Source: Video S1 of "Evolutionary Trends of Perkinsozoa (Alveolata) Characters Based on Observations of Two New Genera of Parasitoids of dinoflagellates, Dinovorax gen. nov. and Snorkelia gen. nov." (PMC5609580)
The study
The authors isolate parasitoids from plankton samples of the Catalan coast (NW Mediterranean), keep one of them, Dinovorax pyriformis, in culture on the dinoflagellate Prorocentrum micans, and study its morphology, ultrastructure, life cycle and phylogeny.

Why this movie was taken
It is part of the light-microscopy description of the life cycle. It follows a P. micans cell infected by D. pyriformis. Single greyscale panel of transmitted light on a Zeiss AxioObserver Z1 inverted microscope; no stain or fluorescent marker is mentioned for this video, so there are no colours to read. The methods give one image every 2 h for 2 days, but the file has about 156 distinct frames, more than that interval would give, so the real frame interval is unsure. No clock or scale bar is visible in the two frames supplied; the text at top right is only a credit. Neither the time since infection at the start nor which visible cell is infected is stated.

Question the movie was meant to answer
What changes, if any, can be seen in the host cell and in the parasitoid over about two days of infection?

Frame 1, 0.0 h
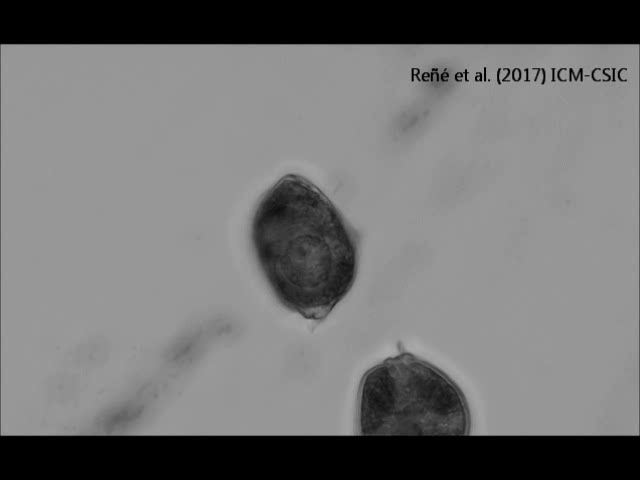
The system is a parasitoid growing inside an armoured alga. *Prorocentrum micans* is a photosynthetic dinoflagellate enclosed by two large cellulose valves, with its flagella and a small spine at the apical end. In related perkinsozoans such as *Parvilucifera*, a flagellated zoospore enters a host, becomes a feeding trophont that digests the host from within, then forms a sporangium that divides into new zoospores and releases them, leaving the host dead. The movie asks how far *Dinovorax* takes this host in about two days.

The central cell is probably the infected one and already holds an established parasitoid. A large round body with a sharp, partly doubled outline lies within its cytoplasm, toward the spine-bearing end. *P. micans* normally keeps its nucleus in the posterior half, so this position favours a trophont, though without a stain a displaced or swollen host nucleus remains possible. The host is not yet consumed: dense material, presumably pigmented plastids and cytoplasm, still surrounds the body, and the theca looks intact. The clear pocket under the apical valves suggests the cytoplasm has pulled back there. The neighbour, partly in view, has dense lobes filling its theca and no obvious round inclusion, but its infection status is unknown. A single frame cannot show whether either cell still swims.

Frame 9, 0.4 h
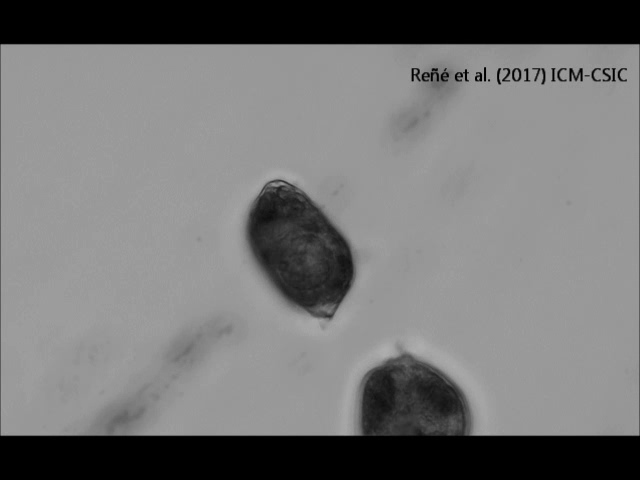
The host has turned in place while the parasitoid inside looks essentially unchanged. The infected *P. micans* holds its pose at first, then tilts and rolls slightly between one frame and the next, presenting a narrower profile, as expected when a flattened dinoflagellate turns partly toward its edge. It shifts only a little, so it is not swimming freely. Weak flagellar beating or passive drift could each have turned it. The neighbour keeps its position too, so staying put does not by itself distinguish infected from healthy cells.

The round body stays in the apical half and remains nearly circular after the turn, which suggests it is roughly spherical. Its size is about the same; the softer outline comes with a focus shift that also blurs the neighbour's spine, so it is not evidence of growth or breakdown. A clear gap now shows under the theca at the posterior end, perhaps from cytoplasmic retraction, but the new viewing angle could simply have exposed it.

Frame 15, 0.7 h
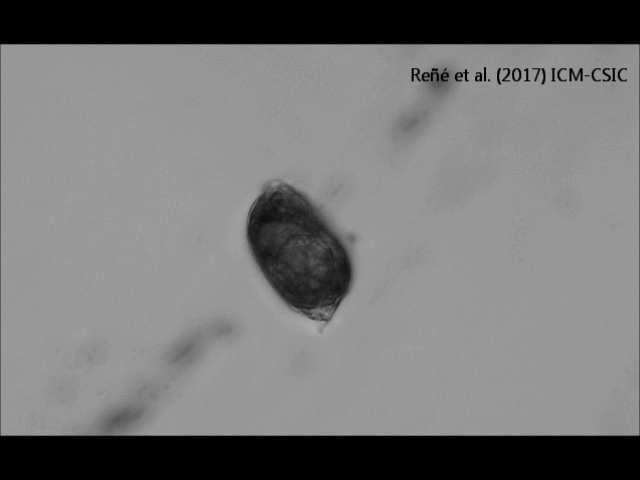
The neighbouring *P. micans* has left the field while the infected cell stays where it was, so the two now differ in behaviour. The neighbour probably swam off, although its path was not captured. The large out-of-focus debris on both sides of the host has not moved, but it may be stuck to the dish, so it cannot rule out a current; the infected host, which shifted only slightly, is the better control. This weakens my earlier point that staying put did not separate the cells. The infected host may have lost effective swimming, or may simply be resting or stuck.

Inside the host, the round body keeps roughly the same size and apical position. Its rim and interior are clearer, with pale patches among darker material, as might be expected of a vacuolated trophont. The theca is also sharper, so better focus could account for this, and it is not evidence of growth or division. A paler, faintly streaked zone on the body's posterior side could be the displaced host nucleus with its condensed chromosomes, but that is a guess. Dense host cytoplasm still surrounds both.

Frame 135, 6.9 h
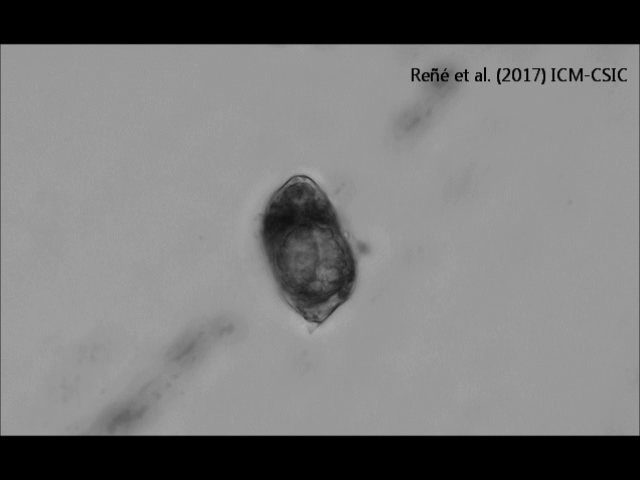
The parasitoid is feeding and growing fast early in this interval, and the host's contents are giving way around it. Its outline widens from about 0.40 of the host's length at 0.8 h to about 0.45 at 1.5 h and 0.50 by 3.0 h, then changes little to 6.9 h. A sphere widening by a quarter nearly doubles in volume, so this is substantial growth. Focus and the host's turning make the exact figure uncertain, but the body looks nearly circular at several angles, so the roll alone should not widen it.

By 2.8 h dense cytoplasm still wraps the parasitoid. The host then rolls further, up to about 4 h, and the apical half looks much paler because the large, pale parasitoid now occupies it. The remaining dark material, presumably plastids and cytoplasm, forms a cap posterior to the body, while the clear space under the apical valves has widened. The roll exposes a different side, so it explains part of this sudden change, but the lasting loss of dark material fits digestion and displacement.

The parasitoid's pale compartments, separated by darker lines, are probably vacuoles in a trophont; they are not evidence of sporangial division. The streaked zone I guessed was the host nucleus brightens at 2.8 h, then is lost from view, either hidden or degraded. The theca remains intact, and the host still has not swum away.

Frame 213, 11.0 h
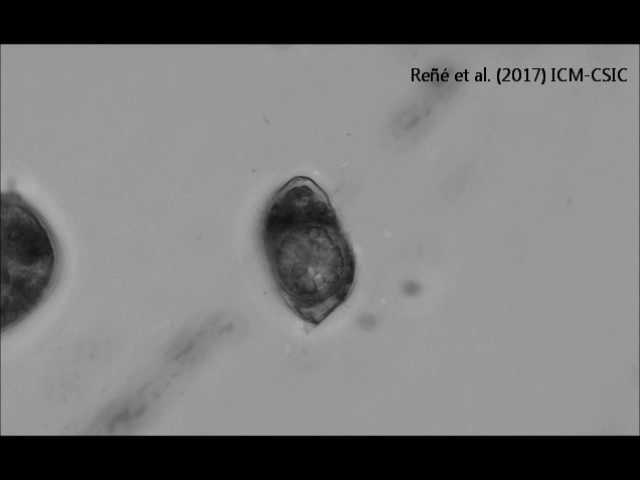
The parasitoid is probably still a feeding trophont, now reorganizing its interior more than enlarging. Its few large pale compartments give way to many smaller rounded ones by 8.3 to 9.0 h, and by 11.0 h a finely mottled interior lies inside a smooth, nearly circular rim. Vacuoles subdividing or filling with stored food could produce this texture, but focus shifts around 9.6 h, so some of the detail may be optical. The body's size has barely changed, and nothing shows sporangial division.

The host's remaining dark contents still cap the body posteriorly. The gap beneath the posterior theca is clearer, with a lobed inner margin, consistent with slow cytoplasmic retraction but also with the new focus. Digestion looks gradual here, and the theca remains intact.

At 11.0 h another *P. micans*, packed with dense contents, has entered the field. It probably swam in, since the surrounding debris stayed put, while the infected host holds its position and pose. This strengthens the case for impaired swimming in the infected host, though adhesion remains possible.

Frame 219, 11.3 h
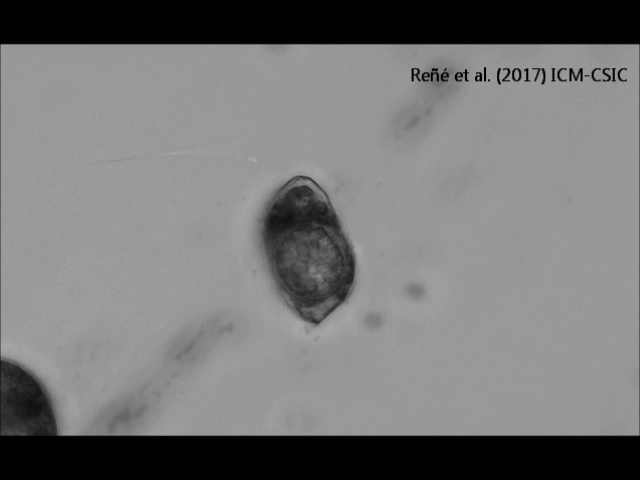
The infected host and its parasitoid do not visibly change, which fits slow digestion rather than a rapid transition toward division. The trophont keeps its size, smooth rim and finely mottled interior. Small differences in the mottling are too slight to count as reorganization. The host's dark remnant still caps the body, and the theca stays closed.

The visiting *P. micans* has moved farther along the same side of the field between two successive time points, 11.0 and 11.3 h, if this is the same cell, while the infected host and the small particles beside it stayed put. Swimming is the likely explanation. With only two positions recorded, nothing shows whether the visitor paused or kept moving. The infected host's immobility is informative mainly because it has lasted for hours.

The pale triangular spine seen on the host at the start still projects from the end nearest the parasitoid, so the apical orientation stands.

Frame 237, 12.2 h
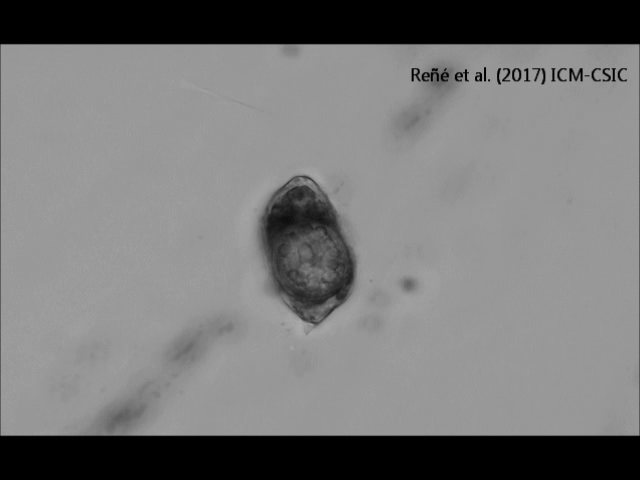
The parasitoid probably remains a feeding trophont whose internal compartments are shifting, with no sign yet of division. It keeps its size and position, but its fine mottling gives way, gradually from about 11.6 h, to more distinct rounded outlines, several near its edge by 12.2 h. These could be vacuoles or food stores merging or moving. A slight change in focus or tilt could produce some of this, since the facets of the valves near the body's end also look different. The host's dark remnant is not measurably smaller and the theca stays closed, so digestion is slow on this timescale.

The visiting *P. micans* edges away through 12.1 h and is gone by 12.2 h, while the host and the larger debris hold still. It probably swam off, as the first neighbour did. The host's apical spine remains visible at the end nearest the parasitoid.

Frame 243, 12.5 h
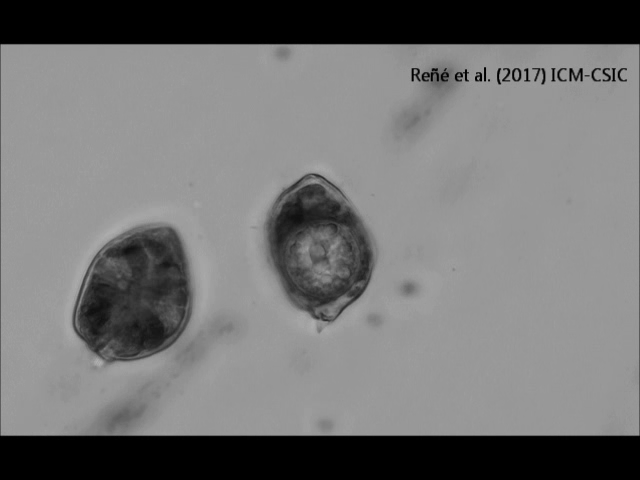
The infected host has rolled to show a broader face, and the parasitoid inside still looks like an undivided trophont. It keeps about the same size and a circular outline, again suggesting a sphere. Its interior is paler, with rounded compartments arranged around a central one. Because this appears in one step with the roll and a focus shift, it probably reflects a new view of existing vacuoles or food stores rather than a rapid reorganization or division.

Dark host material now also flanks the parasitoid, so the host's contents form a rim as well as a cap. The theca remains closed, and a clearer spine beside the notched end nearest the parasitoid confirms the apical orientation.

Another *P. micans*, with dense radiating lobes and no obvious round inclusion, arrives between frames, probably by swimming. Its wake may have turned the host, though weak flagellar beating remains possible.

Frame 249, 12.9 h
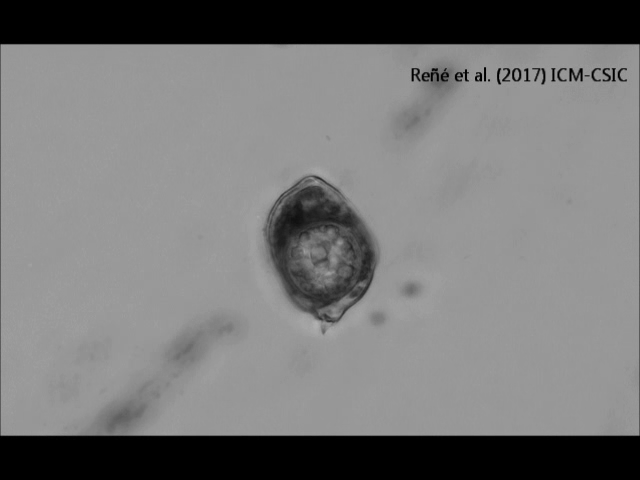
The parasitoid remains an undivided trophont, its internal architecture stable over this short interval. The same central angular compartment, ringed by rounded ones, persists after the host shifts slightly, so these are probably real vacuoles or food stores rather than a passing optical pattern. A rounded compartment near the rim looks a little more distinct by 12.9 h, but slight tilt or focus could account for that. The trophont keeps its size, and the host's dark remnant still caps and flanks it within a closed theca, so no measurable digestion shows here.

The visiting *P. micans* was recorded at a single time point and is gone by the next, at 12.9 h, probably having swum off. In that same step the infected host tilts slightly, widening the visible valve margin on the side facing the visitor, and some small particles shift or disappear. Arrival and departure have thus both coincided with host movement, which modestly favours passive displacement by the visitor's wake over the host's own flagellar beating.

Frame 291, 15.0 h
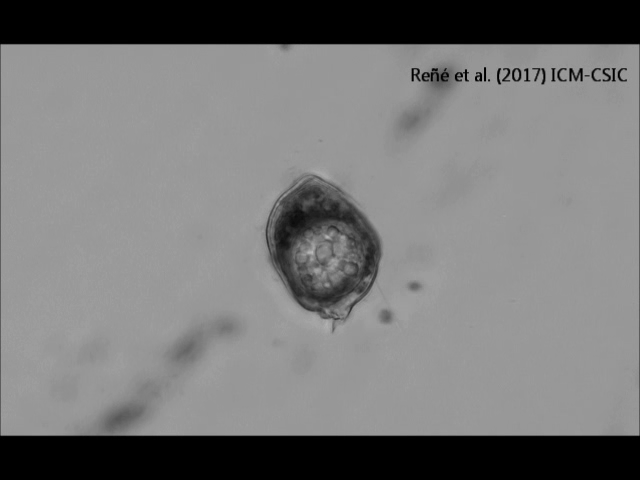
The parasitoid still looks like an undivided trophont, with its internal compartments slowly rearranging while its overall size holds. The central compartment persists throughout, becoming rounder, and from 13.9 h a ring of rounded bodies around it is sharper. These could be vacuoles or food stores enlarging, although nearby particles also sharpen, so a focus drift explains part of this. The central compartment could instead be the trophont's nucleus. No cleavage into zoospores is visible.

The host's dark remnant is not clearly smaller and the theca stays closed, so digestion remains slow. The apical end turns slightly and gradually with no visitor in view, so wakes cannot explain all the host's movement.

From 14.3 h a fine, straight thread runs from the host's flank near the apical end. It could be a motionless flagellum, a mucus strand or an ejected trichocyst. The small particle near the spine shifts along with the host while larger debris stays put, hinting at a sticky connection and keeping adhesion as a possible cause of immobility.

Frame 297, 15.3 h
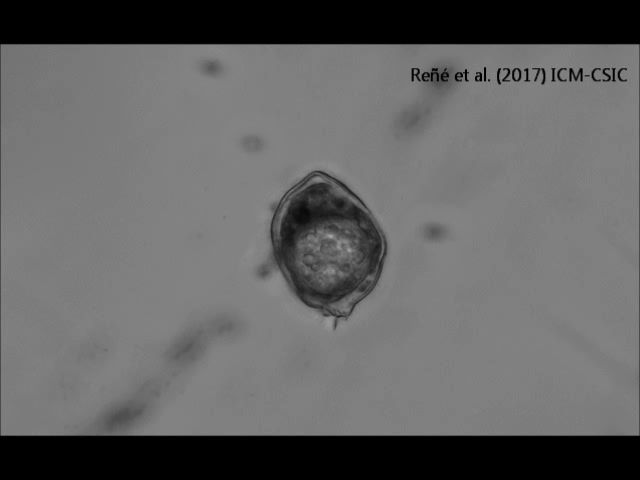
The parasitoid probably has not changed much here; it is now seen in a different optical plane. The trophont holds steady through 15.1 h. Then, in a single step, the round central compartment and its ring lose contrast and a finer mottle of small rounded bodies comes forward. The central compartment is still recognisable, and lighting and focus change in the same step, so nothing shows that vacuoles or food stores suddenly subdivided. The trophont's size is similar or at most slightly larger, and no cleavage into zoospores is visible.

The clear space under the posterior theca is more obvious, fitting further retraction of the host's dark remnant, though the new focus also sharpens this edge. The theca stays closed.

The thread and the particle near the spine are gone, and other loose particles are rearranged, which weakens the sticky-connection idea. The large blurred debris stayed exactly put, as it has from the start, so it is probably fixed to the dish and is no test for currents. The infected host shifts only slightly, so it may be attached or settled.

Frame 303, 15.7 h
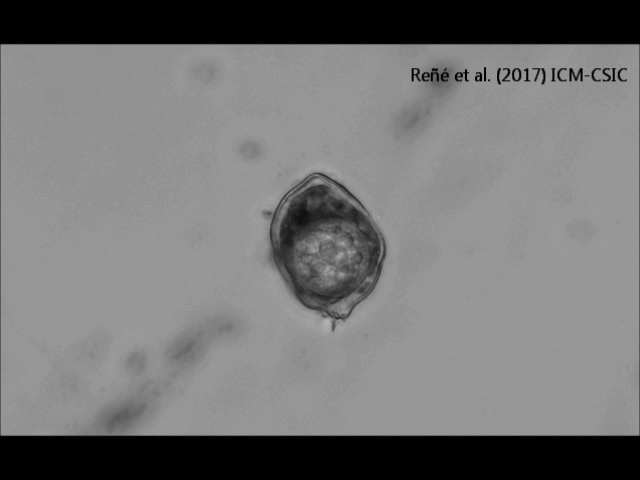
The parasitoid still appears to be a single undivided trophont, and its interior shifts only modestly. Its size and position hold, while some of the fine mottle gives way to broader pale patches separated by darker strands. This could be vacuoles or food stores moving or merging, but the image also brightens and the focus changes slightly, which probably explains why the trophont's smooth rim stands out better from the host cytoplasm. The rounded central compartment is visible at both times; whether it is a vacuole or the trophont's nucleus remains open. No cleavage into zoospores is visible.

The host's dark remnant keeps its extent and the theca stays closed, so no further digestion is measurable. Loose particles around the host have rearranged again while the host barely moves, which fits a settled or attached cell without effective swimming.

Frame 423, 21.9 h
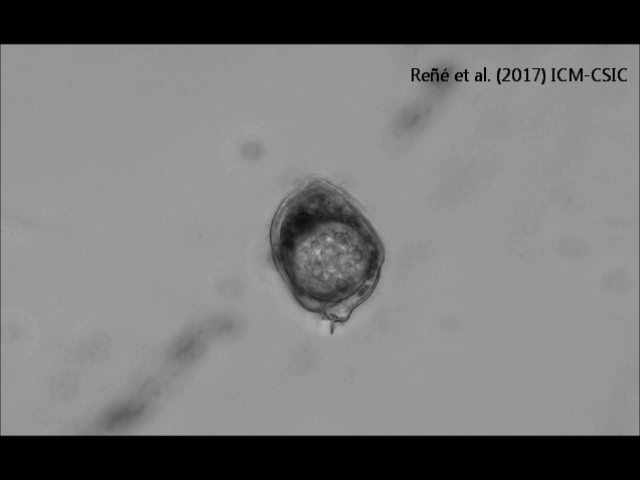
The parasitoid most likely remains one undivided trophont, its contents slowly remodelling while its overall size stays nearly constant for about six hours. The central rounded compartment lasts through the whole interval: it stands out to about 20 h, then is harder to see among small rounded bodies but is still recognisable at 21.9 h. A compartment this durable, about a quarter of the trophont's width, could be a large vacuole or the nucleus; in another perkinsozoan, *Pararosarium*, the late trophont has a nucleus about a third of its diameter [PMC8667275]. A ring-like inclusion near the rim is also followed to the end, so some smaller compartments are durable vacuoles or food stores. The focus drifts back and forth, so the finer mottle may be partly optical. No cleavage is visible.

The host's dark material still caps and flanks the trophont but is slowly shrinking or paling: the darkest part loses roughly a tenth of its area between about 16.7 and 21.7 h. Digestion therefore continues although the trophont no longer widens. The theca stays closed. The host holds its pose while loose particles come and go, and the short spine at its apical end, now seen edge-on as a dark rod, stays in place. Lost motility and adhesion both remain plausible.

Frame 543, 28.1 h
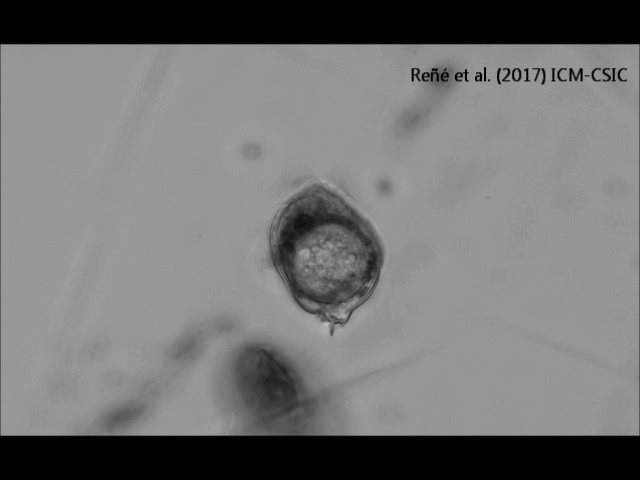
The parasitoid remains one undivided trophont, and its contents become finer over about six hours. The long-lived central compartment is last distinct at about 25.4 h; from 26.0 h a granular centre with small pale bodies near the rim takes its place. Loss of a nucleus-like compartment could mean that nuclear division has begun, but a vacuole could also have broken up, and a slight focus change comes at the same time. The ring-like inclusion persists, so it is probably a durable vacuole or food store. The trophont's diameter is unchanged and no cleavage lines appear, so enlargement still looks stalled.

The host's dark cap persists but keeps losing material, its darkest part covering roughly a fifth less area by 28 h than at 21.7 h, so the parasitoid is probably still feeding. The theca stays closed.

Other *P. micans* come and go, one overlapping the host's edge at 23.9 h, yet the host keeps its pose and its apical spine stays in place. This favours attachment or firm settling and weakens my idea that passing wakes turn it. Fine straight threads also appear away from the host, so the earlier thread need not have come from it; discharged trichocysts or mucus are possible sources.

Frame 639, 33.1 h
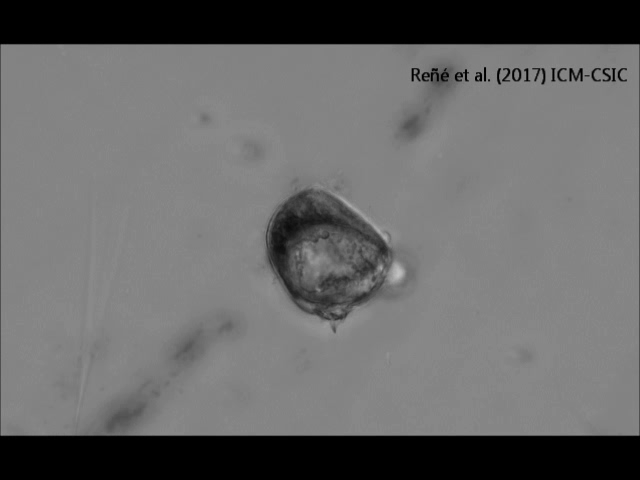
The parasitoid has left its long plateau and is now changing shape, pushing toward one flank of the host. Through 30.6 h it stays round and granular, with its ring-like bodies still visible. From about 31.0 h a pale centre opens while the granules line its edge, and by 32.2 to 33.1 h the body is broader and tapers toward that flank. In a related perkinsozoan, *Maranthos nigrum*, the early dividing stage keeps its cytoplasm at the periphery around a clear central area [PMC8375308], so this may be the switch from trophont to sporont. A large swelling vacuole is the simpler alternative. No cleavage into zoospores is visible, and whether the broadening is renewed growth or only a change of shape is open.

The host responds mechanically: from 31.3 h the flank becomes angular, and the clear gap beneath the posterior theca largely closes, as if its contents were pressed outward, though a slight roll may contribute. A faint dome appears outside that corner at 32.5 h and becomes a bright bleb by 32.8 h, still there at 33.1 h. Growth over three successive time points at one spot argues against an adhering particle. *Dinovorax* is known to release its zoospores through long tubes [PMC8375308], so this is probably the start of a discharge (germ) tube pushed out between or through the valves. The dark cap persists, so the host is not fully consumed.

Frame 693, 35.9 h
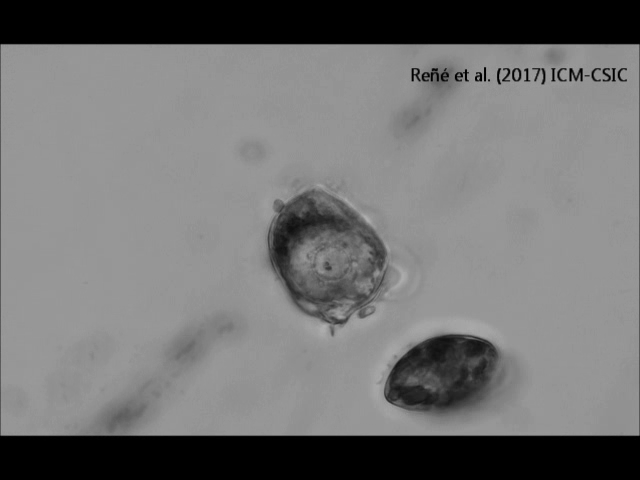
The parasitoid draws itself together and rounds up, probably as it turns into a sporangium. It stays broad and pale-centred until 34.5 h. At 34.6 h its pale centre starts to shrink and the body becomes rounder, and by 35.2 h a circular zone with a dark central spot lies in finely granular cytoplasm. The theca and the surrounding debris are equally sharp before and after, so this is a real rearrangement and not a focus shift. In *Maranthos nigrum* the cytoplasm likewise contracts away from the outer membrane before zoospores bud around a central body [PMC8375308]; the circular zone could be such a body, a nucleus with its nucleolus, or a vacuole with an inclusion. No zoospores are resolved.

The bulge stays fixed at the same corner of the host throughout. In the same step as the rounding it changes from a bright, refractile spot to a pale dome with a faint wider outline, as if dense contents had been drawn back out of it while its wall stayed. This fits a young discharge tube better than leaking host material.

The host's flank is less angular by 35.9 h, so the taper I linked to the species name was transient. The dark cap persists but is patchier. A dense *P. micans*, partly in view at 35.6 h and alongside at 35.9 h, shows no obvious round inclusion.

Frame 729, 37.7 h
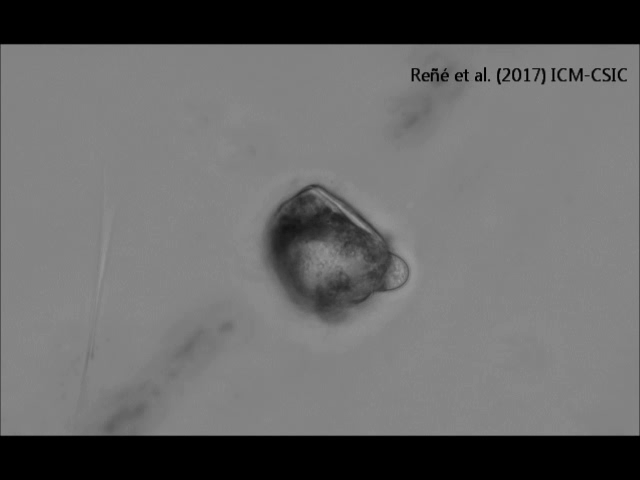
The parasitoid does not bulge out a second time: from 36.8 h the recording goes back to the start of the bulge and shows the same hours in another optical plane. Through 36.5 h the dome and the circular zone are still there, the zone fading. Then the corner of the theca is suddenly smooth and the parasitoid again has a broad pale centre, as at 32.1 h. The sequence that follows repeats 32.1 to 33.1 h step for step, including the passing change in lighting seen at 33.1 h.

This plane cuts through the bulge and shows how it forms. The corner is smooth at 36.8 h, a low bump appears at 37.1 h, and by 37.7 h it is a rounded dome with a thin, sharp boundary and fine granular contents continuous with the parasitoid's side. Starting from a smooth theca, the parasitoid pushes out this dome in about an hour on this clock, which corresponds to about 32.1 to 33.1 h. Turgor or vacuole expansion could drive it. A smooth wall and steady outward growth fit a discharge tube; no opening or zoospores are visible.

The host's dark cap persists.

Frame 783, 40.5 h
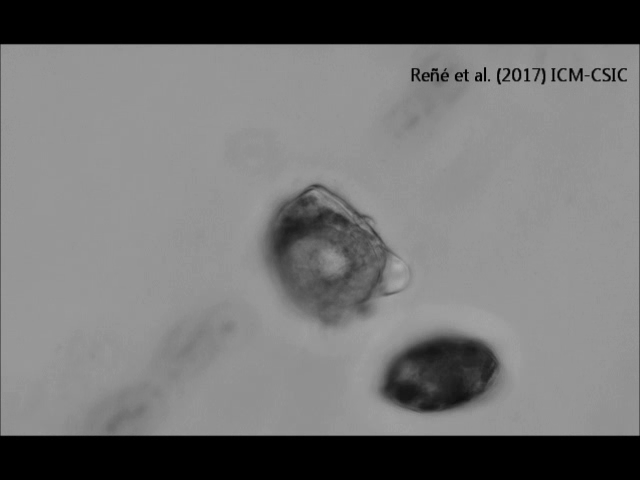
The parasitoid fills the bulge with its own granular cytoplasm, then pulls back and leaves a clear, walled cap, seen here in the second optical plane. This stretch still replays earlier hours, about 33.1 to 35.9 h: the same dense *P. micans* arrives alongside at 40.5 h, in the same place and pose as at 35.9 h.

The bulge reaches its full length, about a sixth of the host's length, by 38.2 h and becomes tapered, with granules inside until 39.1 h. At 39.3 h it turns clear in one step, and the parasitoid's broad pale centre starts to contract, losing more than half its area by 40.3 h, surrounded by a wide granular zone. Focus is steady through this step, and the first plane showed the dome lose its brightness at the same moment, so the withdrawal is real. Fine lines parallel to the host's flank suggest that the cytoplasm has separated from its outer wall. The cap does not collapse, so it has a wall of its own, as expected of a discharge tube that will be used later.

A bright droplet or particle lies just beyond the cap at 39.6 and 40.1 h, then is gone; because the cap never visibly opens, this is not good evidence of discharge. No zoospores are resolved. The host's dark remnant lies mainly at the posterior and one flank in this plane, which need not mean further digestion.

